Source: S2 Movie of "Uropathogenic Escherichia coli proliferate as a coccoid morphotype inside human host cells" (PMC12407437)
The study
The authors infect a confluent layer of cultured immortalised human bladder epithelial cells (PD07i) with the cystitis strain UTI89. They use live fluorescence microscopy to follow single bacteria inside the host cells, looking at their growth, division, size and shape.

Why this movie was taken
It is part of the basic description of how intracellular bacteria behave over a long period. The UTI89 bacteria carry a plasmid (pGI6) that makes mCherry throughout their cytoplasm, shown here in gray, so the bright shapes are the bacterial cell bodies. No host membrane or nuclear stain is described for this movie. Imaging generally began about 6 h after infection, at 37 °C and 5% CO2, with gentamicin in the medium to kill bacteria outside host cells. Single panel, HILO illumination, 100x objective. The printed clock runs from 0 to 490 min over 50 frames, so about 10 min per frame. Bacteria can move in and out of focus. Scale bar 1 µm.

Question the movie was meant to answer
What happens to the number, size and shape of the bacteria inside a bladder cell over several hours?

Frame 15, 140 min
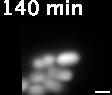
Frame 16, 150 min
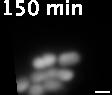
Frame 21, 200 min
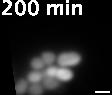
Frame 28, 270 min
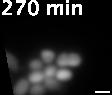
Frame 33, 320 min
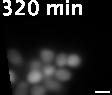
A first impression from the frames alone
Very long constriction: about 100–130 min from first waist to open gap in three separate cells. Frames: the upper-row cell has two lobes by 140 min and a dark gap by about 260. The middle-row cell has a waist from about 150 and a gap by 280. The outer-corner cell has a waist from about 240–250 and a gap by 360–370. Established: in fast-growing E. coli visible constriction takes roughly tens of minutes at most. Inference: either septal wall synthesis is slow, or daughters are sealed early and their outer wall and envelope split late. Three cells starting up to 100 min apart show a similar duration, so this looks like a property of the state rather than one sick cell. The visible waist may occupy an unusually large share of the cycle.

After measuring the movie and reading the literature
One bladder-infecting bacterium pinched in two slowly
Inside a bladder cell, one of three E. coli bacteria proposed as evidence clearly took about 90-100 minutes to go from a waist to two separate-looking daughters, but other cells in the paper's movies pinched in 30-60 minutes, which is ordinary for slowly dividing E. coli.

The tests that would settle this claim could not be run: S2 has no depth information, division marker or photobleaching, and no growth-matched extracellular control exists. The comparison that could be run, with the paper's other intracellular movies, came out against it.

The reader claimed three bacteria each took 100-130 min from first waist to open gap. I compared midline brightness with the dimmer lobe in every frame. One of three supports a long duration: the upper-row bacterium is flat at 1.0 to 120 min, falls steadily from about 170 and levels off near 0.6 at 260-270, about 90-100 min. The corner bacterium has no waist at 240-260; it dips from 270-290 and opens at 360, while one daughter dims, and the authors already count two daughters at 320. The middle bacterium overlaps neighbours and its gap refills.

The same measure in S4 gives only 30-50 min in two of two cells. Thus 1 of 4 timeable cells reaches 90 min. Division rings agree: active narrowing takes about 50-60 min in two S4 cells, 40-50 in one S5 cell and 30-50 in two S3 cells, so 0 of 5 exceeds about 60 min. One printed cell in Fig 4f is slower, losing about 140 nm of radius in 60 min without closing. These strains carry fusions, unlike S2.

Was the cell sealed early and split late? In one of two S4 cells the gap is full when the ring closes; in the other it deepens 20-30 min more. A short separation phase is possible. A blur model shows gap depth in S2 cannot date sealing. Best reading, about 60%: variable, ordinary slow-growth constriction, with extra time in one S2 cell for daughters to round and part. The mechanism is untested.

The paper reports interdivision times of 121, 156 and 281 min and 'prolonged coccobacilli division times', and shows slow rings in Figs 2d,e, 4f and S5c. Its Methods define division from FtsZ arrival to disassembly. Waist-to-gap time is not reported in what I read.

The nearest known result is lab E. coli with a 199-min cycle: 49 min of constriction, 27% of the cycle, with cooler growth. Another study found constriction time nearly unchanged between 78- and 143-min doublings. What remains is a single slow bacterium. Many unfused intracellular cells imaged in 3D beside slow-growing 37 C controls would be needed to go further.

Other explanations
1) Septal wall synthesis is truly slow, about 100 min (about 15%). FOR: S2 upper cell (1 of 3); Fig 4f (1 cell). AGAINST: 0 of 5 timed rings exceed about 60 min of active narrowing.

2) Daughters sealed early, outer envelope splits late, as the main cause (about 10%). FOR: in S2 a sealed pair could already give 0.83; in S4's upper cell the gap deepens for 20-30 min after ring closure (0.88 to 0.77). AGAINST: in S4's lower cell the gap is full (0.67) in the frame where the ring is smallest (70 min). So 1 of 2 leaves room for a short separation phase. Sealing itself was not measured; no photobleaching or membrane data exist.

3) Focus, tilt or overlap stretches the times (about 15% as the main cause overall; likely decisive for the middle cell and material for the corner cell). FOR: unequal lobes, width measure at its limit, gap refilling. AGAINST: upper cell has near-equal lobes and a smooth fall from 170 to 260. No 3D data for S2, so the reader's own refuting test cannot be run.

Display processing (StackReg, rolling-ball subtraction, PureDenoise) may alter gap depth; it is unlikely to make a 90-min trend. Photodamage is not excluded.

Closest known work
PMC4388696 (opened by keyword passages), nearest: wild-type lab E. coli, from first visible indentation to FtsZ loss 48.8 +/- 3.0 min in a 199-min cycle, 27 +/- 2%, n=44. Same: slow cycle and constriction close to the 30-60 min ring times here. Differs: lab rods, cultures grown at room temperature, endpoint FtsZ loss rather than open cytoplasmic gap. What is left as new: one intracellular UTI89 cell with a 90-100 min waist-to-gap time.

PMC9426451 (opened by passages): average constriction time almost the same at 78- and 143-min doubling (28 C), against a simple growth-rate rule.

PMC5603902 (opened by passages): constriction dynamics differ between fast and slow growth.

PMC5736910 (Salmonella inside host cells; opened by passages): no constriction duration in the passages returned.

PMC9233674 (UTI89 filaments; abstract only). PMC6311098: tried, not in the open collection.

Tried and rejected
- Uniform 100-130 min in three cells: rejected, 1 of 3.
- My first reading that S4 rings narrow over 70-80 min: withdrawn; widths are flat for the first 10-30 min, so active narrowing is about 50-60 min and 70-80 min is ring residence.
- Waist width in S2 from transverse half-maximum: unusable, neighbours touch.
- Dating closure from dip depth: rejected by the blur model.
- Share of cycle: births not seen; not testable.
- Duplicate frames: none; saturation only in frames 1-5.
- Broth-grown cells at the same 37 C, HILO, same marker: no such movie. S7 gives 1 extracellular ring, bar at 0 and gone by 10 min, already constricting at the start.

